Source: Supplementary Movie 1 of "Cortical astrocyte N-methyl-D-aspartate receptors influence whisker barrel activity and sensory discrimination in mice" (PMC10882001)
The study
The authors use a virus carrying shRNAs to knock down Grin1, the gene for the essential NMDA receptor subunit, only in cortical astrocytes of adult mice. They image calcium in astrocytes and nearby neurons with and without whisker stimulation.

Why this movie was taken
It is the control example (non-silencing shRNA), the counterpart of a knockdown movie. It shows one field in layer 2/3, imaged in vivo by two-photon microscopy; the paper's whisker-vibration imaging was done in awake, head-fixed mice (90 Hz, about 13.8 frames per second). Top row: astrocytes, with membrane-tagged Lck-GCaMP6f, as a heat map (left) and in green (right). Bottom row: neurons, with RCaMP1.07, as a heat map (left) and in magenta (middle), then the green-magenta overlay (right). Both sensors report calcium. White arrows mark two neurons. A white * marks whisker stimulation (stated as 8 s in the figures, 5 s in the methods). The printed clock is in seconds; no scale bar.

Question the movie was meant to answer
Does calcium in astrocytes and neurons of a control mouse change during whisker stimulation, and if so where and when?

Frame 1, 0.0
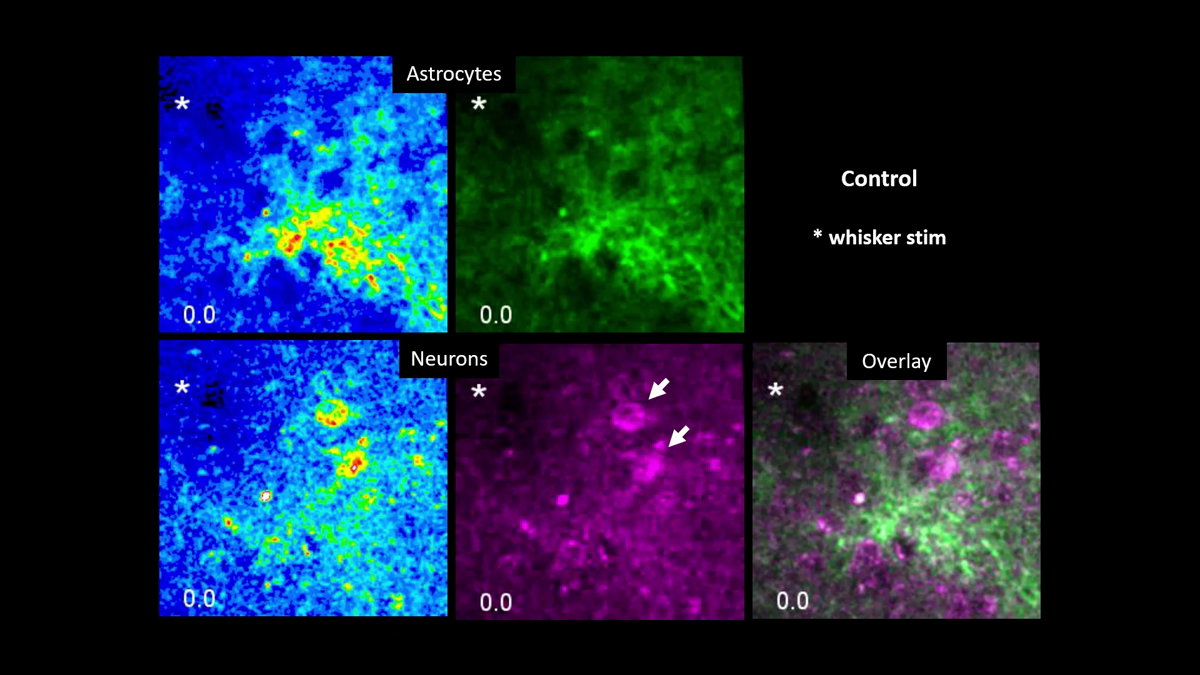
Layer 2/3 of barrel cortex is receiving whisker input in this field, since the stimulation mark is already on at clock 0.0; a single frame can't show whether calcium has begun to rise. Whisker deflection normally drives thalamus, then layer 4, which releases glutamate onto layer 2/3 neurons. Spikes and synaptic currents let calcium into those neurons, and RCaMP1.07 reports it. Astrocytes wrap the same synapses with fine processes, where transmitters and neuromodulators can raise calcium through receptors, channels and internal stores; Lck-GCaMP6f sits at the membrane and reads these local signals. The non-silencing shRNA should leave astrocyte Grin1 intact, so this movie gives the normal response against which its loss is judged.

The astrocytes form a spongy mesh with dark gaps, probably neuronal somata and vessels, and their signal is strongest in one patch below the arrowed neurons. That patch could be higher resting calcium, or simply denser membrane or more sensor. The upper arrowed neuron is a ring, as expected when the sensor is kept out of the nucleus; the lower is a compact bright soma, with fainter somata and neuropil around them. One small spot bright in both channels is probably autofluorescence, so I wouldn't count it as activity.

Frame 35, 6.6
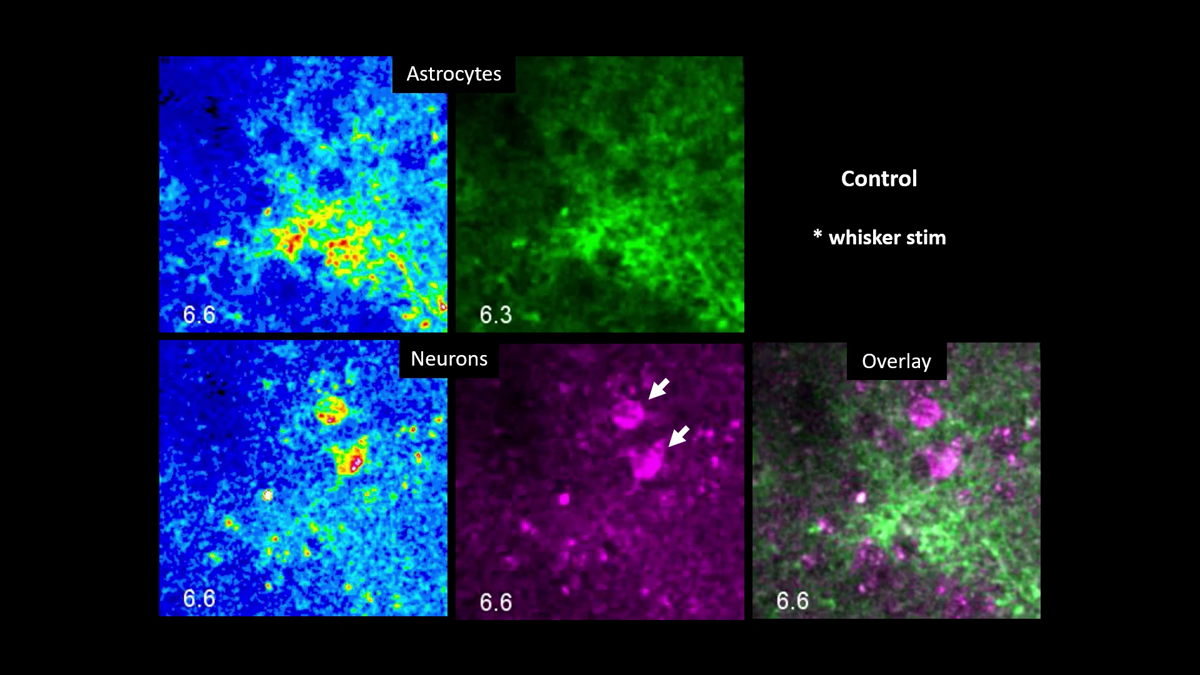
The two arrowed neurons take up calcium during whisker stimulation, and the signal falls as it stops. RCaMP1.07 in both is clearly raised by 1.2 s, and by 2.7 s a long process, probably a dendrite, stands out from the lower soma toward the astrocyte patch. Both somata dip a little near 3.3 s and recover, the upper one brightest at 5–6 s, as expected if repeated spiking keeps opening voltage-gated calcium channels. The neuropil is also high and drops with the somata once the mark goes off at about 6.1 s, so the input reaches more than these two cells. A structure near the lower edge is bright only at about 0.6–2.4 s, possibly another neuron responding briefly. The process fades between 4.8 and 5.4 s, but the imaging plane shifts then, so focus may explain part of it.

The astrocytes rise slowly and diffusely, by only about 3–4% across the field from the first second to 2–6 s, and have hardly fallen at 6.6 s. On top of this come small bright spots: two above the patch at about 1 s, and one near the lower edge from 3.9 s that persists at 6.6 s. These are possibly local microdomains.

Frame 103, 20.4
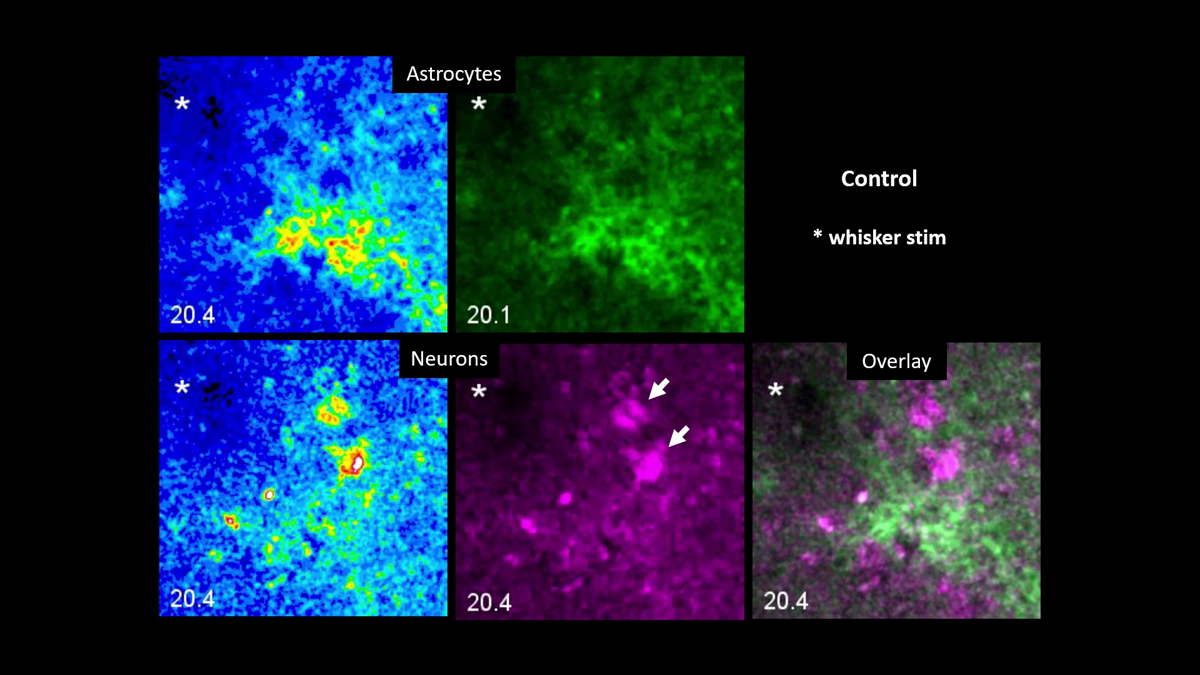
After the stimulus the neurons clear calcium, but the lower arrowed neuron's next rise isn't captured. Both somata dim until 13.8 s, consistent with spiking having dropped while pumps and exchangers remove calcium. Between 14.7 and 15.0 s the recording jumps: fine texture in both sensors is unrelated across that step, so separate stretches have probably been joined. The lower neuron is already loaded at 15.0 s, with no stimulus mark, and climbs only modestly further by about 18 s. It is therefore active before the second stimulus, probably through spontaneous firing or the awake animal's own whisking, but when that activity began is unknown.

The mark returns at about 19.0 s. By 20.4 s the upper neuron and the neuropil have brightened from their pre-stimulus level, an early whisker response, although fine puncta soften slightly. The lower soma was already raised, so little of its brightness can be credited to the whiskers. Its process is faintly visible around 9–11 s.

The diffuse astrocyte signal sinks back over about 7–10 s, later than the neuronal fall, and the spot near the lower edge goes with it. One spot at the far edge of the field lasts from 6.9 to about 9.6 s. A branch beside the central patch swells at 15.6–16.2 s without stimulation and has mostly faded by 18–19 s, so astrocytes also produce such events spontaneously.

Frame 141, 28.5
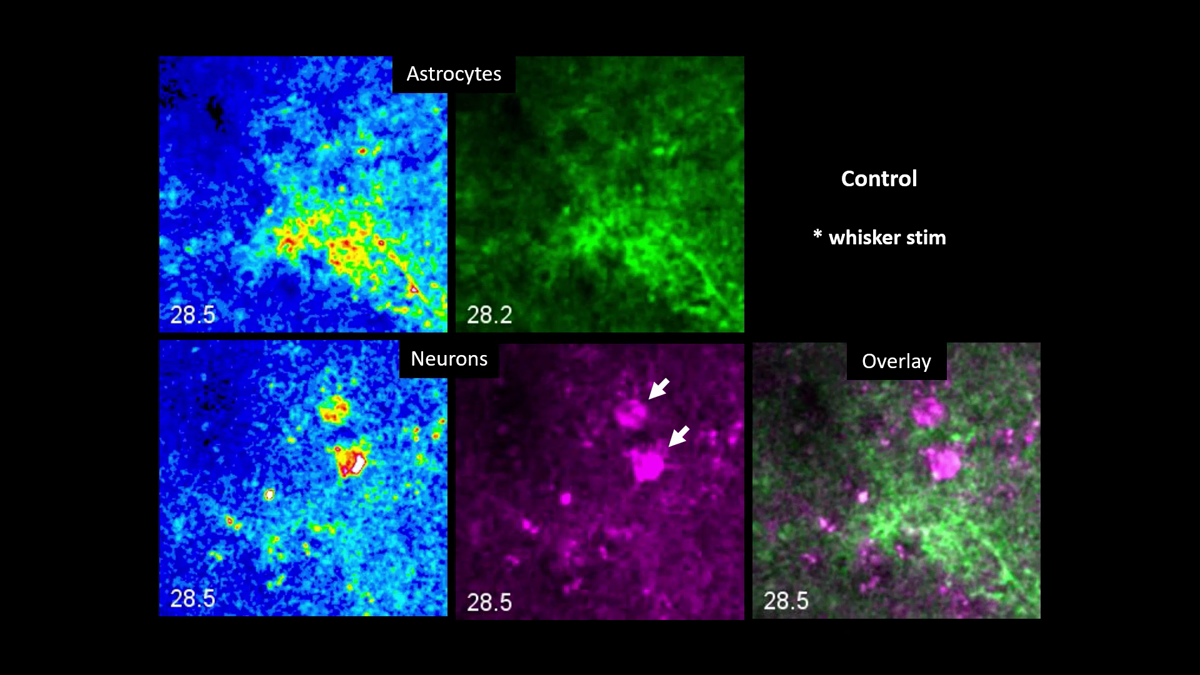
The second whisker stimulus recruits both arrowed neurons, other cells and the neuropil, and the astrocytes answer more slowly. An early response peaks near 21 s, dips at about 21.6–22.2 s and is followed by a larger one: the upper neuron peaks near 25.5 s, while the lower stays near maximal to 27.9 s with its process out. A soma-sized RCaMP1.07 structure beside the autofluorescent spot fills with calcium from 20.4 s, peaks at 21.0 s and fades by about 24 s, while the spot itself stays sharp, so this is probably another neuron responding early. A structure near the lower edge with a short process follows at 23.4–24.9 s.

The clearest astrocyte event is in processes against the flank of the lower arrowed soma. Separate points there light up at 24.3 s, persist through 27 s and are nearly gone by 28.5 s, several seconds after that neuron's rise. Other spots flare far from the patch (25.5–28.5 s), above it (from 26.1 s) and on a branch (from 27.6 s, just before the mark ends at about 28.1 s). Under them the diffuse Lck-GCaMP6f signal climbs slowly, by about 7%, to its highest level near the end of stimulation. Delayed responses to released transmitter would fit, though individual spots may be spontaneous. The mark spans all but the last few tenths of a second of this interval, closer to the 8-s than the 5-s protocol.

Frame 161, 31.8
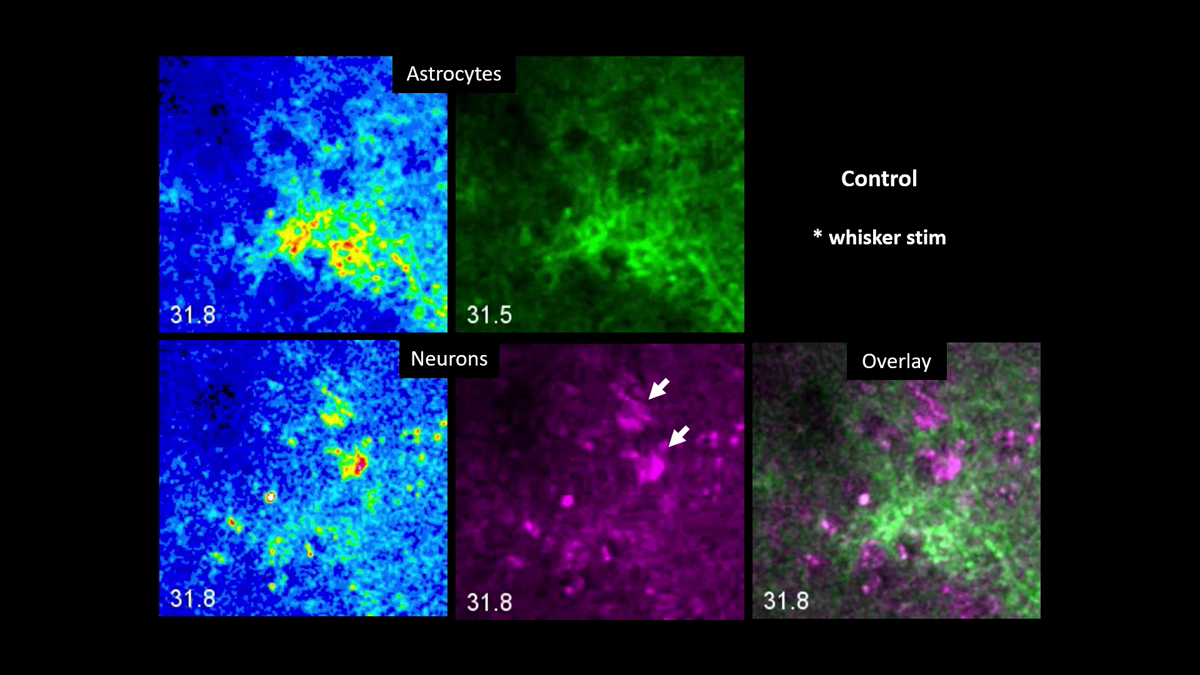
The arrowed neurons lose calcium after the second stimulus, as expected when whisker-driven spiking drops and pumps and exchangers clear the load. The lower soma falls steeply until about 29.4 s, then levels off and is slightly dimmer at 31.8 s, though still the brightest neuron. The upper one fades to a weaker ring. RCaMP's own slow decay, or some continued firing, could explain the lingering signal. The brain also shifts, since the autofluorescent spot smears at 29.1 s and the upper soma is distorted at 31.8 s, so the exact decay speed isn't reliable.

The astrocytes relax more slowly than the neurons. Their diffuse signal is still near its stimulated level at 29.4 s, when the neuropil has already fallen, and drifts back by about 31.5 s; the central patch dims by a few percent with it. Slow store release or slow extrusion of calcium could cause such a lag, which the movie cannot separate. The hot spots on the branch and above the patch are lost around 29.1–29.4 s, during the movement, and do not regain their strength once the tissue steadies, which favours brief local calcium events. Two other small spots, one beyond the upper neuron and one at a branch end on the patch's far side, are bright at about 30–31 s, without stimulation.

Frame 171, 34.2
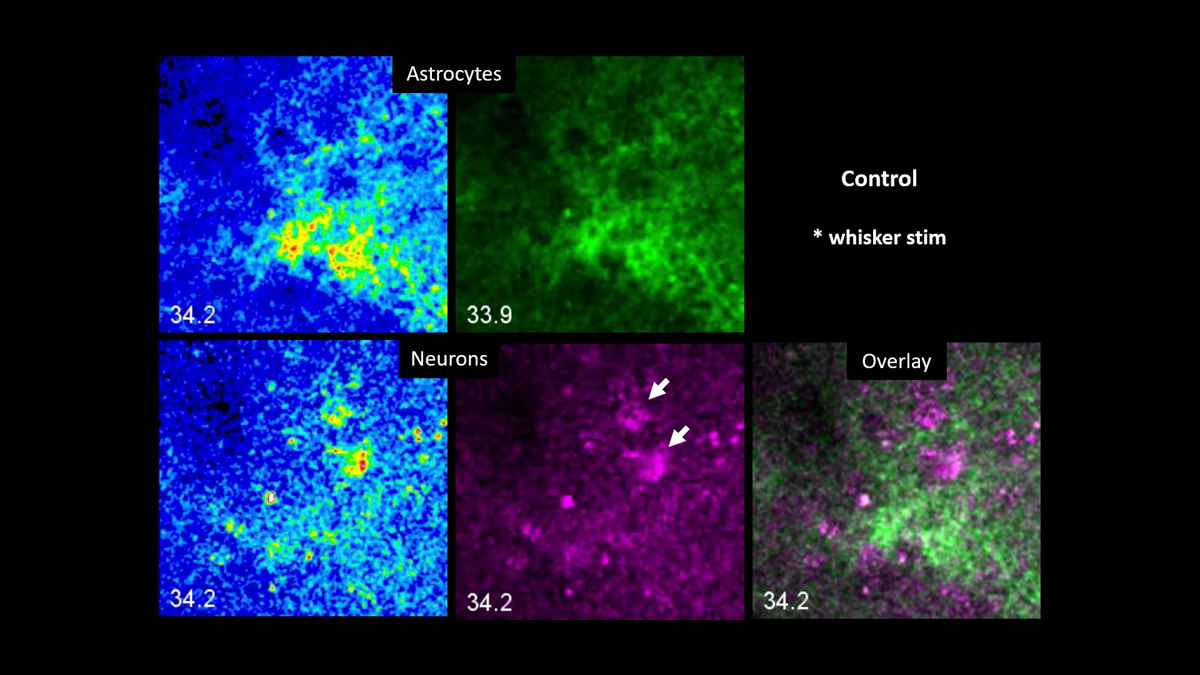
The arrowed neurons sit in a quiet interval with a residual calcium load, about 5 s after the second stimulus. The lower soma stays the brightest cell and dims only slightly from 31.8 to 34.2 s, while the upper one remains a weak ring. The fall at the end of stimulation has therefore given way to a slow tail, probably from slow RCaMP decay or low ongoing firing. No long process stands out from the lower soma, as expected without strong drive.

Astrocyte calcium shows no delayed wave, and the central patch stays much as before. A thin astrocyte branch extending from the patch is clearest at 32.4–33.6 s and blurs by 34.2 s. A small local calcium rise is possible, but fine RCaMP1.07 puncta also weaken in the noisier frame at 34.2 s, so a small focus shift explains its fading at least as well. I would not count it as a late whisker response.

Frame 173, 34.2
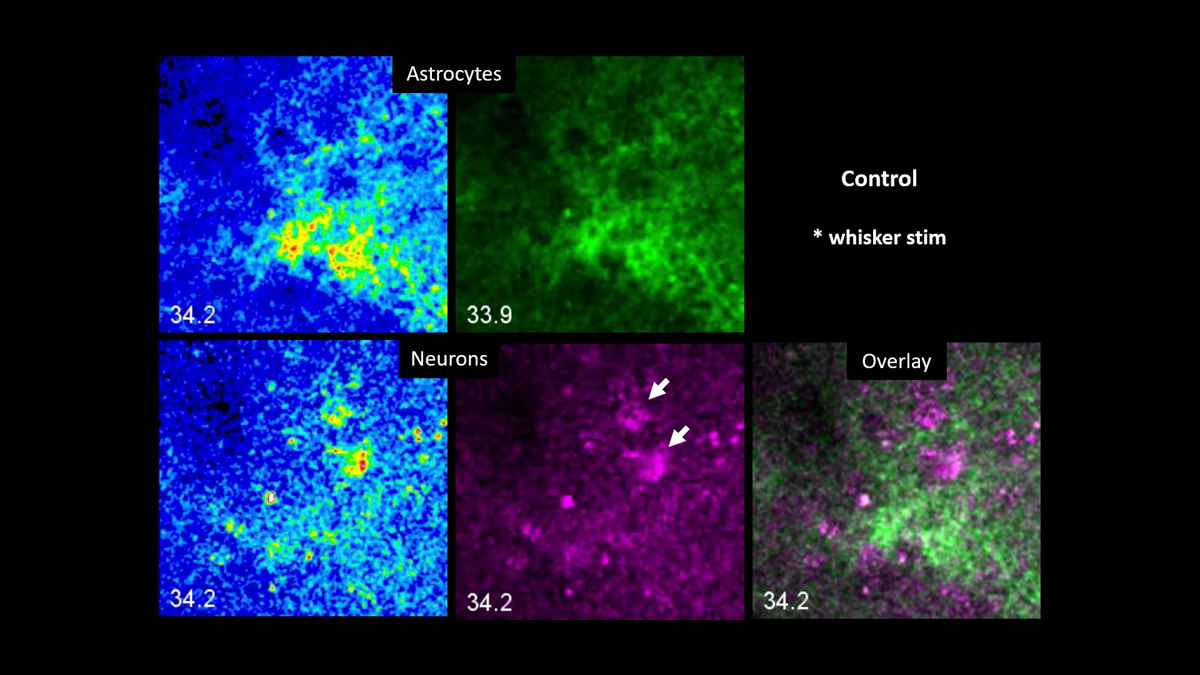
The clock stays at 34.2 s, so this is the same moment and says nothing about whether calcium has stabilised. The recording ends with the lower arrowed neuron still the brightest cell, so its full return to rest isn't captured.

Across the movie, calcium in both arrowed neurons and the neuropil is high during both stimuli and falls after each, and at least one further cell responds early in the second. The lower neuron is also loaded before the second stimulus, so not all of its activity is whisker-driven, but the jump at 14.7–15.0 s hides when that activity began.

The astrocytes show two kinds of signal. A weak diffuse rise builds through each stimulus and outlasts the neuropil response by a few seconds. Brief hot spots sit on top of it, the most striking around the lower neuron's soma at 24–28 s. Some spots occur without stimulation, so two trials can't separate evoked from spontaneous ones, but the diffuse rise and fall repeats in both. No travelling wave is seen. Nor can this control alone show that NMDA receptors carry these signals; that needs the Grin1 knockdown comparison.

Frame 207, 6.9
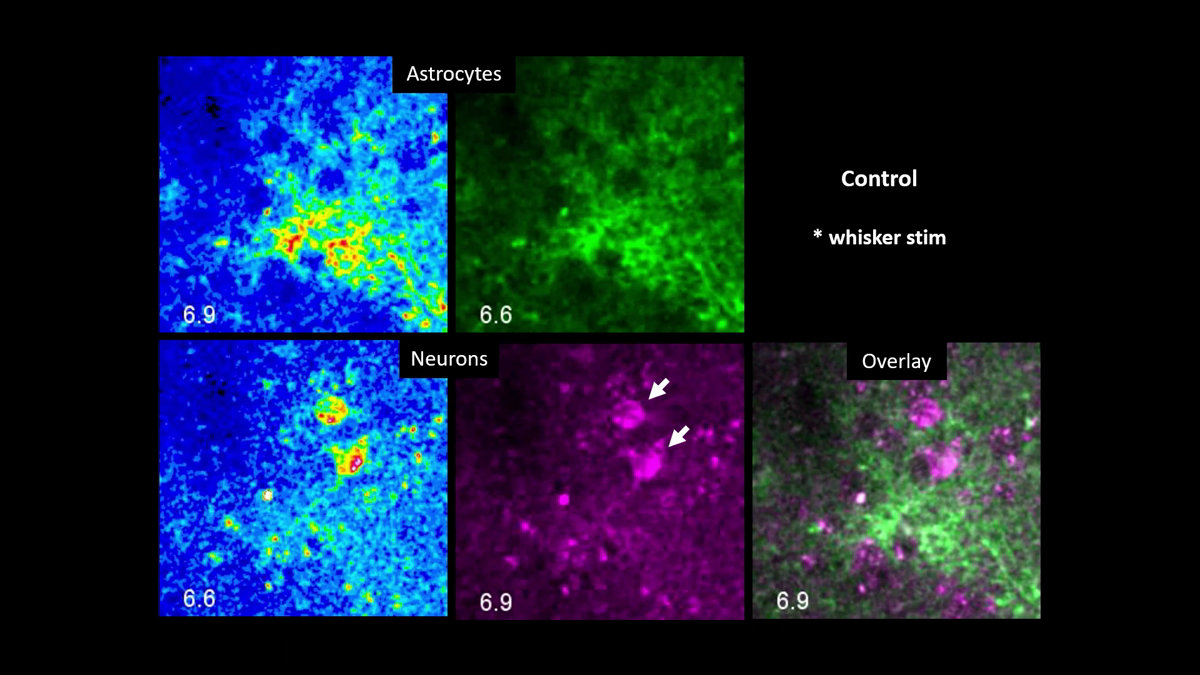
The clock has restarted, and the responses match the first stimulus, so this is a replay and not a third trial; the calcium drop from 34.2 s to rest remains unseen.

The arrowed neurons fill together: both are calcium-loaded at 0.9 s. The lower neuron's process stands out from 2.1 to 4.8 s but fades by 5.7 s, with the stimulus still on. Its fading therefore isn't simply stimulus end. A change of imaging plane at 5.1–5.4 s, when the dark outline beside the soma sharpens and astrocyte branches change shape, is a likely contributor; synaptic adaptation is possible.

The astrocytes show two spots above the central patch at 0.9 s, dimming by 2.1 s and gone within another second or two, probably microdomain transients. Calcium spots near the lower edge brighten from about 4 s, with more along nearby branches by 5.7 s. Another beside the patch grows from about 5.1 s, before stimulation ends, and is strong at 6.9 s, when one at the far edge has also appeared. The diffuse signal is still up at 6.9 s although the neuropil has dropped, so astrocyte calcium lags the neurons. Since the mark was already on at zero, these times aren't true latencies.

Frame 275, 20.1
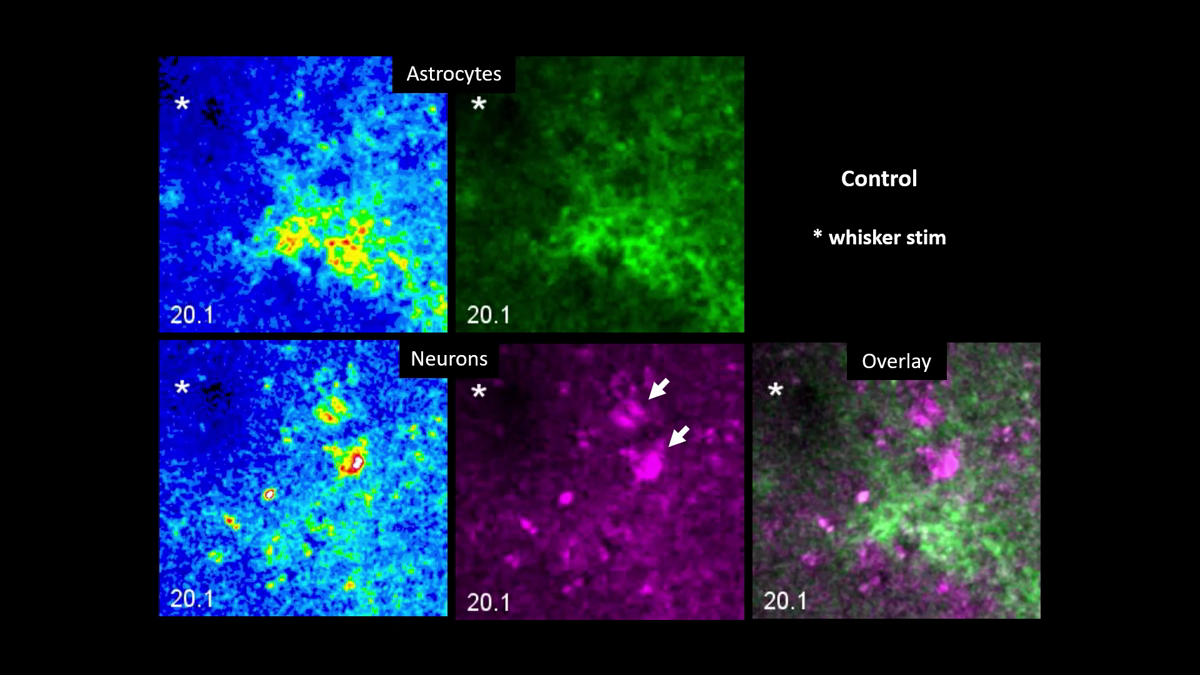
The same interval replays, so this is no new trial, and it shows the lower arrowed neuron active without whisker stimulation, though not how it became so. Its calcium falls to a faint, ring-like soma by about 13.2 s. The picture then jumps at 14.7–15.0 s, and the soma is high as soon as the new stretch begins, still high at 15.9 s and somewhat higher at 18.3 s, with no stimulus mark. That sustained load suggests repeated spiking, perhaps from cortical network activity or self-generated whisking, with RCaMP's slow decay prolonging it. The upper neuron stays fairly low. The mark returns at about 19.0 s, and neither neuron has risen much by 19.8 s; the upper one is just beginning to brighten at 20.1 s. The lower soma is already loaded, so its onset can't be read.

The astrocytes settle after the first stimulus: the diffuse signal declines over several seconds, the spots near the lower edge weaken by about 9–10 s, and the far-edge spot goes by about 10 s. The branch microdomain beside the central patch appears in the new stretch, flares around 16 s and has largely faded by 18.3 s, while the neuron stays active. It therefore doesn't track the neuron's calcium load, though an initial burst of transmitter could still have triggered it.

